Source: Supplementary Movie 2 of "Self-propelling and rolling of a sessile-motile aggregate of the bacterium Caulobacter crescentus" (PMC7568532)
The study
The authors film rosettes, which are clusters of stalked cells of the wild-type bacterium C. crescentus (CB15) joined near a common centre, in growth medium sealed between two coverslips about 50 µm apart. They ask whether and how such clusters move, and compare them with solitary swarmer cells.

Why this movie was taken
It illustrates how rosette motion is measured. Phase contrast, 100x oil objective, no fluorescent label; the look of cells changes with distance from the focal plane. The stage was adjusted by hand to follow rosettes, so the background can shift. Main view 47 x 36 µm (640 x 480 pixels); printed clock 0.00 to 35.21 s. A dashed red and white circle surrounds the rosette; the lower right inset appears to be a zoom of it (its scale is not stated). Red arrows: velocities near the focal plane measured by particle image velocimetry. Blue arrows: velocity field reconstructed from a fitted rigid rotating body.

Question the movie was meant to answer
How do the parts of a rosette move over time, and how do the measured velocities compare with the rigid-body model?

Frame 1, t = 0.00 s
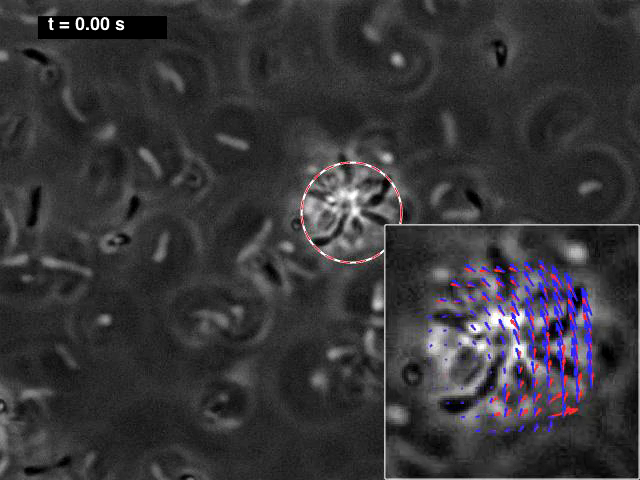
The rosette is a cluster of stalked *Caulobacter* cells joined by their holdfasts, the adhesive at the tips of the stalks, with the cell bodies and free poles facing outward. In this species, a stalked cell nearing division builds a flagellum at the pole opposite its stalk, and the daughter normally swims away as a swarmer. Until it separates, its flagellar motor can push or pull the whole colony. Flagella are not resolved here, but a few of them pointing in different directions would add up to a net force and a net torque. The experiment asks whether the cluster responds as one rigid body.

The rosette, about 7 µm across, is intact: dark, in-focus cell bodies radiate from a bright hub where the stalks and holdfasts probably meet. It is already moving. Measured velocities are almost zero on one flank and grow steadily across to the other, turning direction along the upper rim, as expected for counterclockwise rotation in the image combined with drift. The rigid-body field follows most of this pattern but departs from it at the lower edge of the fast flank, where a measured vector points sideways. That could be a flexing cell, a passing neighbour or tracking error. Surrounding solitary cells lie at many depths, and one frame cannot show which of them swim.

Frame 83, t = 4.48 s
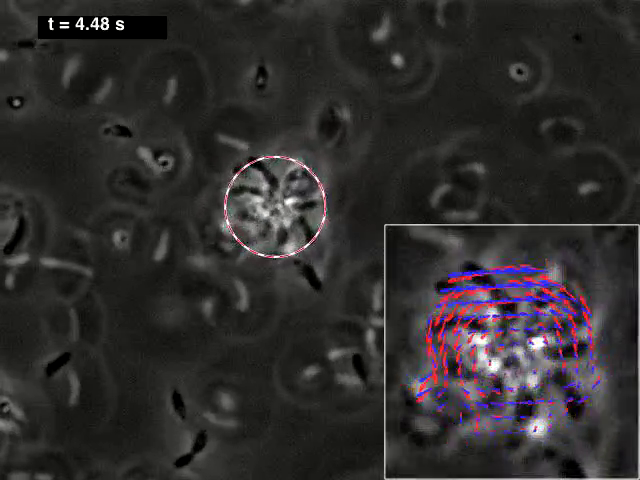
The rosette spins counterclockwise as one unit, stalls, then spins again. Its cells turn about 90° in the first 1.6 s, rock back about 15° clockwise, hold until roughly 2.9 s, and then turn a further 110° or so by 4.48 s. Travel fades with the spin, from about 3 to below 1 µm/s, and returns with it. Shared rises and falls are expected if the same few flagellated cells supply both torque and thrust; a paused motor, or flagella that briefly oppose one another, could explain the gap.

The colony ends about 5.5 µm from its start along a curved, uneven path. Out-of-focus solitary cells around it keep their places, so this is real displacement; they are probably stuck to the glass or not swimming.

The drawn velocities follow motion inside the tracking circle, not motion past the glass, so their slow point is not a true pivot. Both fields show the counterclockwise sweep, but the measured vectors turn down more strongly along the left flank. Different cells are in focus, so the rosette has probably also tilted.

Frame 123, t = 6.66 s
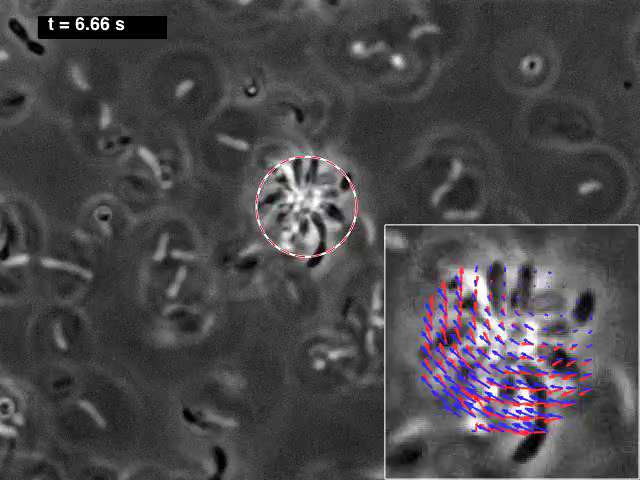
The rosette's spin falters a second time. It first turns about 65° counterclockwise over 1.4 s, at about 50° per second, while drifting about 2.7 µm to the right. From about 5.9 s the pair of cells at its upper rim and a single cell on the upper right flank stop advancing, then slip back about 10-15° clockwise, and the colony itself backs up slightly.

Spin and travel again fade together. Inertia is negligible at this scale, so the balance of forces has probably changed: a flagellar motor may have switched or paused, or opposing flagella may briefly cancel. A slight backward turn needs a small reversed torque, or recoil against the nearby glass, and not just a loss of drive.

Some cells become newly sharp, and the axis probably tips a little as well.

The rigid-body field runs more diagonally than the measured vectors along the bottom. Because these vectors are relative to the tracking circle, the shift of their slow point to the upper right need not mean that the colony pivots there.

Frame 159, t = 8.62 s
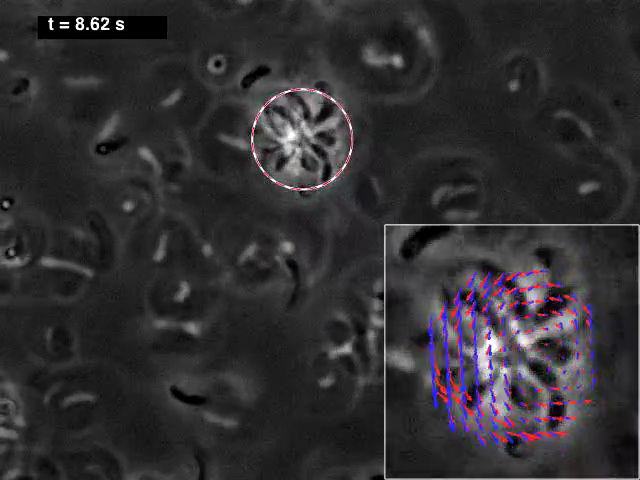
The rosette slips a few more degrees clockwise until about 7.0 s, then recovers its counterclockwise spin at a faster pace than before. A dark cell at its lower rim swings up the right flank toward the upper right, about 140° in 1.6 s, close to 90° per second.

The colony also moves about 5 µm up past solitary cells that stay put, fastest (roughly 4-5 µm/s) between 7.5 and 8 s. Its heading bends from right, through up, to upper left, about 100° while the body turns about 125°. This supports thrust fixed in the colony: off-centre flagella held by the holdfasts would turn their push with the body and curve the path. A motor that paused or switched, then resumed, could explain the gap, but no flagellum is visible.

The body also tips as it travels. In the authors' three-dimensional model of this same rosette (Supplementary Movie 3), its axis leans from about 33° to 66° while the colony stays about 1 µm above the glass, so it is probably rolling along the surface.

The rigid-body field captures the left flank's fast vertical motion but underestimates sideways motion along the upper and lower rims.

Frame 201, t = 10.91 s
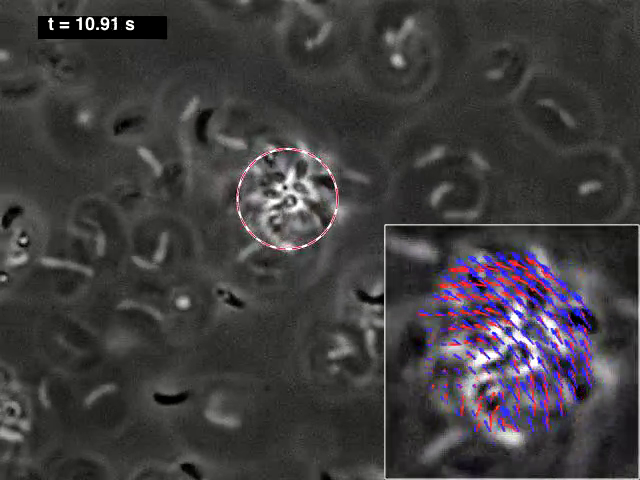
The rosette keeps spinning counterclockwise and loops back on itself, as expected if thrust fixed in the colony turns with the body. It turns about 180° in 2.3 s (80° per second), while its heading swings about 205°, from upper left, through down, to lower right. It therefore covers about 8 µm but ends only 4.5 µm away. I see no new pause.

A neighbouring cell beside the colony also drifts left and down while more distant cells hold their places; it may be carried by the rosette's flow or be swimming itself.

By the end, short oval and ring-like profiles replace the radial spokes, because cells are seen nearly end-on. The three-dimensional model of this rosette (Supplementary Movie 3) has its axis leaning to about 80° with the colony still within about 1 µm of the glass, so rolling explains the change better than a change of depth.

Measured vectors fan from sideways along the top to steep at the lower right, while the rigid-body field stays more uniformly diagonal. Out-of-plane rolling could contribute to the sweep, but not by itself to their mismatch.

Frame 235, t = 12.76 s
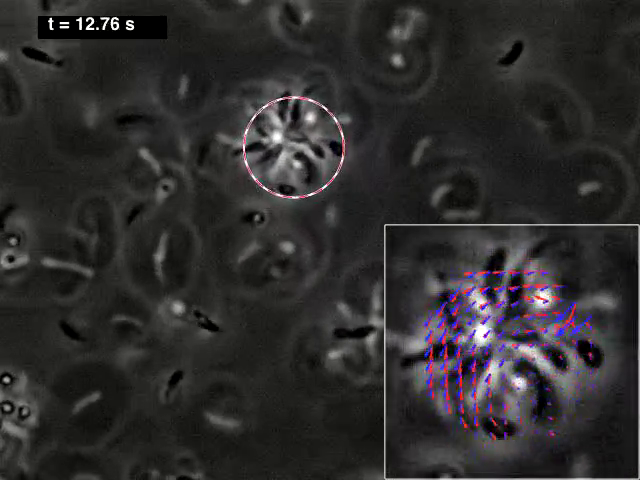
The rosette's counterclockwise spin persists while its path turns with it, carrying the colony a net 3.8 µm. A cell seen end-on at the lower right flank swings to the right flank, about 40° in 0.55 s, close to earlier rates. The colony moves to the right, then up, then upper left; its heading turns about 140° while the body turns about 120°, consistent with thrust from cells attached to a turning body.

The slow point of the drawn velocities jumps between flanks within 0.6 s, far faster than the body turns. Those velocities are relative to the tracking circle, so the jumps mostly reflect small slips of the circle against the colony and say little about its flagella.

Radial spokes return around the hub. Stationary neighbours look no sharper, so the rosette itself has probably tilted, with different members brought into the focal plane.

The rigid-body field fits the left flank well, but runs more diagonally than the sideways measured motion near the top and upper right, where out-of-focus cells may degrade tracking.

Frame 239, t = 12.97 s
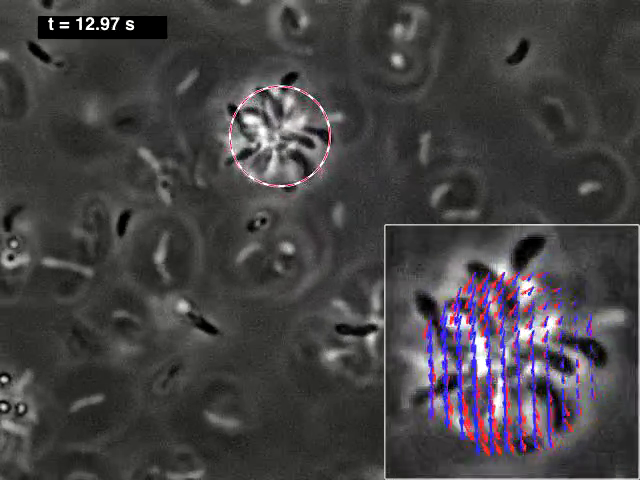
The rosette keeps its counterclockwise spin while moving a further 1.3 µm toward the upper left. Cell bodies at the top, left and bottom swing about 15° together in 0.2 s, near the earlier rate. On the right flank, two cells barely change angle but lengthen from oval profiles into rods. A flat spin alone would not do that, so the colony is probably tipping as well and bringing their long axes nearer the focal plane, though a small focus change could help. Spin, travel and tipping together are what a cluster rolling on glass would show.

The drawn velocities first circle a slow region at the lower right, then become nearly parallel and vertical. The body turns steadily across this switch, so it probably records a slip of the tracking circle and not a burst of flagellar thrust.

The rigid-body field matches this main vertical motion, but misses the diagonal slant of the measured vectors along the upper and lower rims.

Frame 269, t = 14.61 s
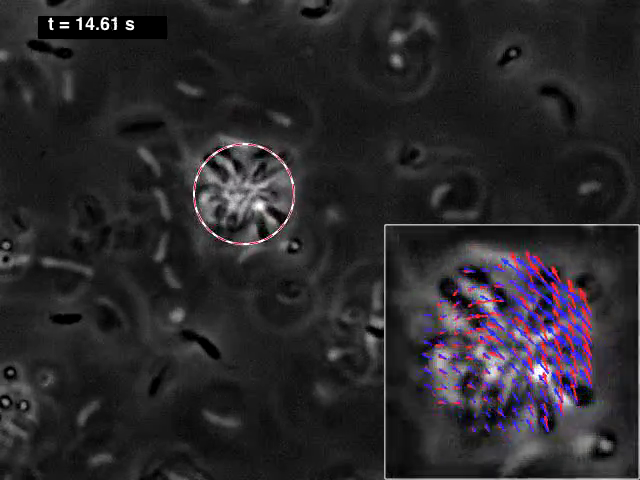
The rosette keeps turning counterclockwise at about 60° per second, slower than the 80-90° per second it reached at 7-11 s but without a stop. It turns about 100° in 1.6 s, as a curved cell at the lower right swings around the right flank. Meanwhile the colony travels a net 5 µm past neighbours that stay put, at about 3.5 µm/s, and its heading bends from upper left, through left, to downward. Course and body still turn in the same direction, which supports thrust fixed in the colony, although the course now turns somewhat faster than the body. Why the spin weakens is unclear: fewer active flagella, a tilted axis or drag near the coverslip would all do it.

A pale cell beside the rosette shifts left about 4 µm, perhaps swept along by its flow.

Cell profiles shorten and dim toward the end. Stationary neighbours change sharpness too, but the three-dimensional model of this rosette (Supplementary Movie 3) has its axis swinging from about 85° to 40°, so the colony really is rolling.

The rigid-body field captures the circling near 14.06 s, but at the end underestimates steep motion on the right flank and sideways motion at the upper left.

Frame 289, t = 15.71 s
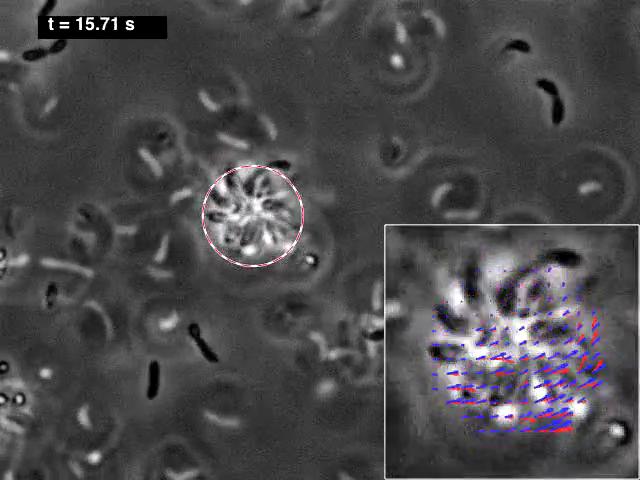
The rosette stalls again: its spin and its travel both fade, as expected if they share the same flagellar drive. A dark cell at the lower right still swings counterclockwise in the first 0.2 s while the whole body turns about 10°, and the colony moves about 1 µm down and to the right. From about 14.9 s this cell and another beyond the upper right rim keep nearly constant angles, with a small clockwise slip of less than 10° near 15.2 s. After 15.15 s the colony stays almost in place.

A motor pause or opposing motors could each cause this. Grip on the coverslip is also possible, but the three-dimensional model of this rosette (Supplementary Movie 3) keeps it about 1 µm from the glass both before and during the stall, so no new approach is evident.

The drawn velocities stay sizeable although the body hardly turns. They are relative to the tracking circle and their lengths do not track the colony's speed, so they are not evidence of rocking.

Lower cells shorten into bright-ended profiles, but stationary neighbours sharpen too. The rigid-body field matches the slow top and sideways lower motion, yet underestimates steep motion on the right flank.

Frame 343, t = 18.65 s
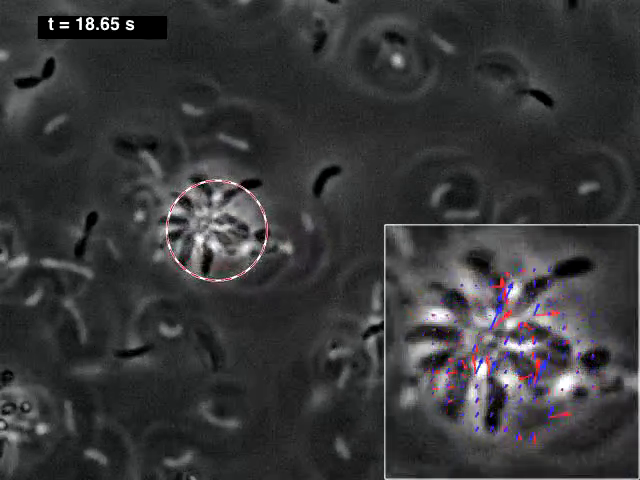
The rosette comes out of its stall gradually, with slow spin returning before faster travel. Two rim cells hold nearly the same angles from 16.14 to 16.69 s. A ring-like, probably end-on cell then swings from the upper left to the left flank, about 30° counterclockwise in 0.9 s, less than half of the fastest rate so far. The colony creeps only about 2 µm until 18.10 s, then moves 2 µm left in 0.55 s past neighbours that stay put, as the spin also quickens. Turning without much travel suggests a returning torque with little net thrust, as when flagella pushing in different directions partly cancel.

A solitary cell about 10 µm below pivots through roughly 90°, perhaps tethered by its holdfast. Another drifts 5 µm toward the colony, far slower than typical swarmer swimming, so flow may carry it.

At the end the measured vectors are large and scattered inside a slow rim, and agree poorly with the rigid-body field. A flat spin would not do that, so local rolling or failed tracking beside the overlapping neighbour is likely.

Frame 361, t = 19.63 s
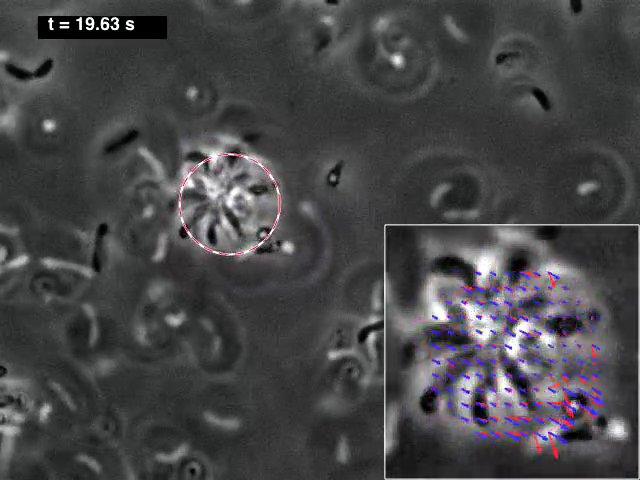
The rosette regains travel faster than spin: it covers about 3.6 µm in 1 s while turning only 15-20° counterclockwise, roughly a fifth of its fastest rate. Cells at the upper right rim, right flank and lower rim shift by similar angles, so the turning is shared by the body.

The colony first moves up and left, then swings to up and right past neighbours that hold their places. That clockwise change of heading, by about 100°, opposes the body's turn, so thrust fixed in the colony cannot explain it alone. Probably the balance of flagellar forces changed, through a motor switching or another flagellum resuming, or a tilt redirected the push. The upper right cell moves farther from the hub and blurs, which suggests tilt, although several neighbours also change appearance.

From about 19 s the measured vectors are often nearly parallel. Since they are relative to the tracking circle, this reflects slow spin plus slips of the circle, not the speed of travel. The rigid-body field follows them then, but misses steep motion beside the ring-like cell at the lower right.

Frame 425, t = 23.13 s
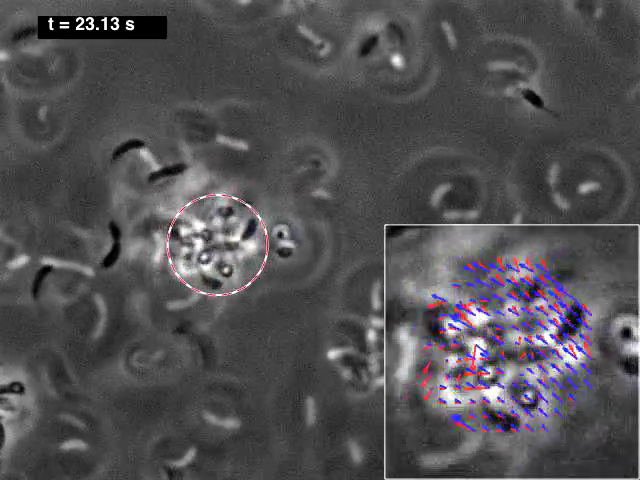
The rosette mostly rocks in place for about 2.3 s, then leaves with spin, travel and roll together, so forces that had cancelled become unbalanced. Until about 21.9 s the hub shifts about 1 µm back and forth and rim cells turn 10-20° each way, so the body rocks in angle as well as position. From about 21.9 s the upper rim cell swings counterclockwise by roughly 30-35° in 0.65 s. The colony moves about 4.5 µm in 1.1 s, first down and left, then down, past neighbours that stay put.

By the end, ring-like end-on cells replace the spokes. In the three-dimensional model of this rosette (Supplementary Movie 3) its axis swings about 60° within 0.65 s near 22.6 s, so the colony is rolling as it travels; neighbours sharpen too, so refocusing contributes.

The ring-like cell and its dark companion at the lower right stay behind, so they are probably neighbours rather than members, and the steep vectors I noted there may be theirs.

The rigid-body field captures the sweep around the lower left at 20.29 s, but now misses scattered motion on the left flank, where end-on cells may mislead tracking.

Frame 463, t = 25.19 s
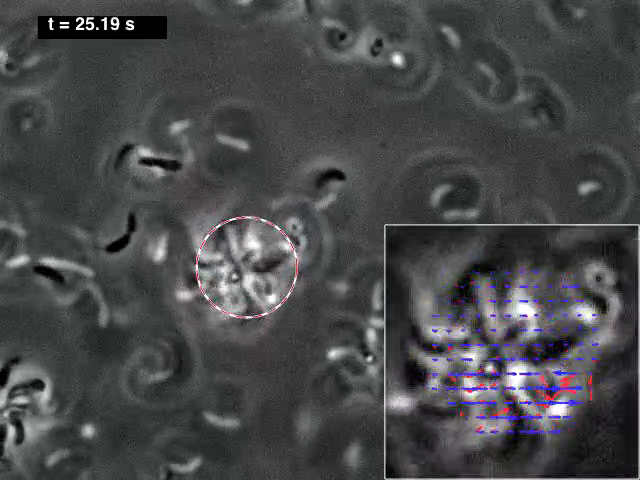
The rosette turns backwards, about 30-35° clockwise between 23.4 and 24.1 s, so its net torque has reversed. Two end-on cells in its lower half and a dark cell on its right flank all swing clockwise together. Meanwhile the colony moves about 2 µm up and right; near 24.2 s both motions reverse, and it travels about 3.5 µm down and right in 1 s with slow counterclockwise spin. Torque and course change together, as expected if one flagellar motor switches direction or opposing cells take turns to dominate.

The colony also leaves the surface. In the three-dimensional model of this rosette (Supplementary Movie 3) the gap to the glass grows from about 2 to nearly 4 µm and the axis tips from about 95° to 150°. Loss of grip could itself change how torque becomes motion, so the reversal need not be a motor event.

From 24.43 s, radial spokes replace the end-on profiles, in keeping with this roll and rise; neighbours blur and resharpen, so refocusing contributes.

The rigid-body field now shows almost purely sideways motion, strongest in the lower half, while the few sizeable measured vectors scatter at the lower right; this fit is unreliable.

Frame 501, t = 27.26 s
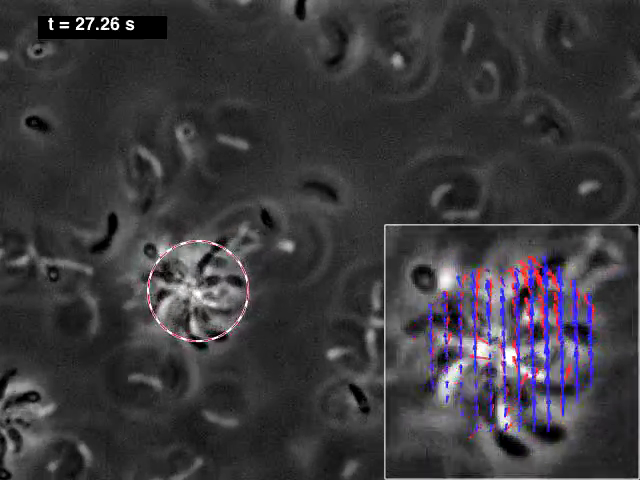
The rosette regains counterclockwise spin first and fast travel later. It turns slowly, at about 30-35° per second, while the hub stays within about 1 µm from 25.5 to 26.5 s. From 26.61 s the colony moves about 3.3 µm left and down in 0.65 s, at about 5 µm/s, as an upper right cell turns about 45°, close to the fastest spin so far. Torque without much thrust, then both together, is what flagella that oppose one another and later push in concert would give.

The colony has also come back to the surface: in the three-dimensional model of this rosette (Supplementary Movie 3) the gap to the glass falls from about 3 to 1 µm by 25.7 s. Renewed contact may help turn torque into travel by rolling.

A curved neighbour ahead of the colony drifts about 1.4 µm left, perhaps pushed by its flow, while more distant cells stay put. Crisp spokes replace the mottled profiles near 25.96 s, as the colony tilts and descends; neighbours change sharpness too.

The parallel vectors at 26.94 s are relative to the tracking circle, so they do not measure the travel. Now both fields grow toward the right flank, but the model stays vertical and misses sideways vectors near the hub.

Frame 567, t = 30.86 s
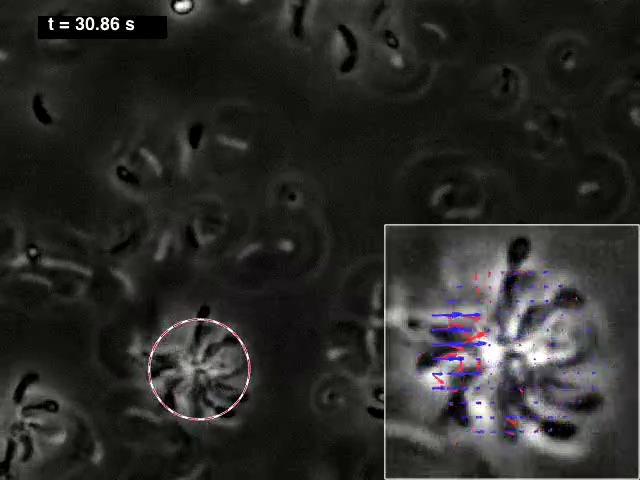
The rosette travels around an open loop, and its course turns the same way as its spin but about twice as fast. Its heading swings counterclockwise from down through right, up and left to down, about a full turn in 3 s, while its cells turn only about 175° in the whole 3.6 s. Thrust fixed in the colony can therefore explain the sense of the curve but not its pace; changing flagellar forces or the roll must also redirect the push. Travel slows to about 1 µm/s near 29.5 s, then reaches roughly 5-6 µm/s at the end.

End-on profiles replace the spokes by 28.46 s and give way to them again. The three-dimensional model of this rosette (Supplementary Movie 3) keeps it within about 1 µm of the glass while its axis swings back from about 110° to under 20°, so the colony rolls as it circles; refocusing contributes.

The rigid-body field captures sweeps at the lower, right and upper flanks, but these vectors are relative to the tracking circle. Now both fields show mainly sideways motion on the left flank only, which a flat spin cannot produce; a few large vectors from an overlapping neighbour might.

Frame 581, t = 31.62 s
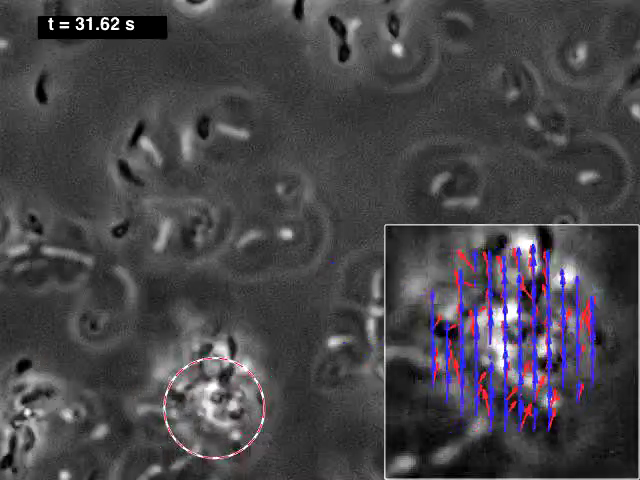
The rosette keeps spinning counterclockwise while its course carries on turning the same way. Its heading swings from down-left to down and slightly right, covering about 2.6 µm in 0.65 s (4 µm/s) past neighbours that stay put. Over this short stretch course and body turn by similar amounts, which again fits flagellar thrust fixed in the colony. Cells along the upper rim turn roughly 25° by 31.18 s, close to the early rate, but those at the lower right turn only about 10°. A flat rigid spin would turn them equally, so the colony is tilting too. End-on and ring-like profiles then replace the spokes. In the three-dimensional model of this rosette (Supplementary Movie 3) its axis tips by more than 30° and it rises from about 1 to nearly 3 µm above the glass, with refocusing contributing.

The final upward velocities are probably not propulsion. Solitary neighbours also jump up, by about 0.8 µm in the last 0.1 s, as focus and brightness change, so the stage was probably moved. The nearly uniform rigid-body field, longer than most measured vectors, likely reflects that shift.

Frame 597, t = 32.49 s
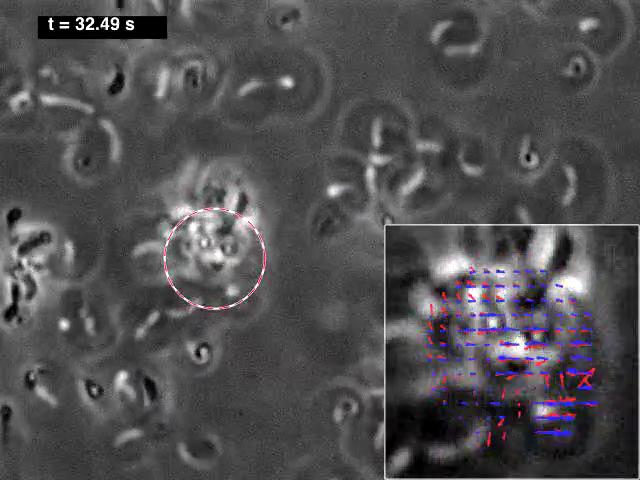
The rosette pauses its travel and turns briefly the other way, so its net torque has probably reversed. Two end-on cells near the hub and a dark cell beyond the upper right rim all swing about 20° clockwise between 31.84 and 32.27 s, then hold their angles. The measured velocities agree at 32.05 and 32.27 s, running up the left flank and rightward along the top. In free swarmer cells of this strain the motor switches direction, giving forward and backward swimming [PMC4302598], so one switching cell could do this; a tilt or rebalanced opposing flagella could too. As in the clockwise turn near 24 s, the three-dimensional model of this rosette (Supplementary Movie 3) places it about 3 µm off the glass, so altered surface drag may also matter.

The colony rises about 11 µm in the image, but so do its neighbours, confirming stage movement. Relative to them, it wanders about 1 µm and ends almost where it began. A second cluster to its left keeps its place and orientation, perhaps stuck to glass or lacking active flagella.

The rigid-body field captures the left-flank sweep at 32.27 s. Now both fields show sideways motion, strongest at the lower right, but the model misses the measured vertical vectors along the left flank.

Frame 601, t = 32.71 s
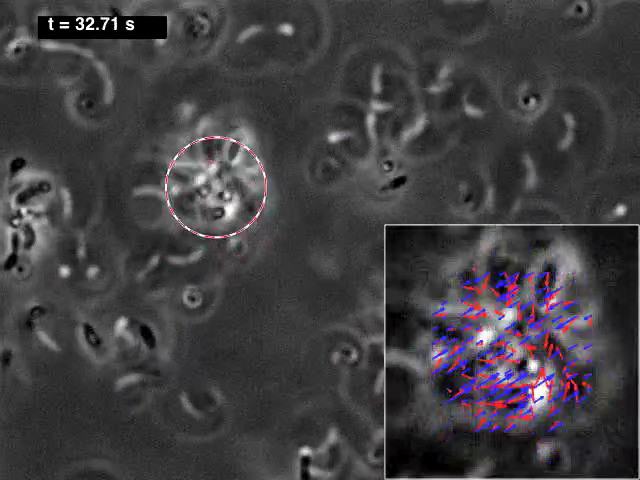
The rosette stays stalled: over this 0.22 s it neither travels nor turns measurably, so its flagellar forces and torques still nearly cancel, or its motors are paused. The two end-on cells near the hub and the dark cell below them keep almost the same angles, so the brief clockwise turn does not continue. The colony rises nearly 4 µm in the image together with its neighbours, and stays within about 0.3 µm of its place among them.

The long, parallel downward vectors at 32.60 s are therefore not propulsion. The rosette shifts downward within the tracking circle as the circle catches up after the stage move, and the rigid-body fit probably absorbed this as translation.

Radial spokes then reappear in the upper half while the end-on cells persist below. A slight tilt is possible, but some neighbours change sharpness too. The rigid-body field now runs diagonally up and right, whereas the measured vectors scatter, especially along the top and lower right, probably because changing cell profiles disrupt tracking.

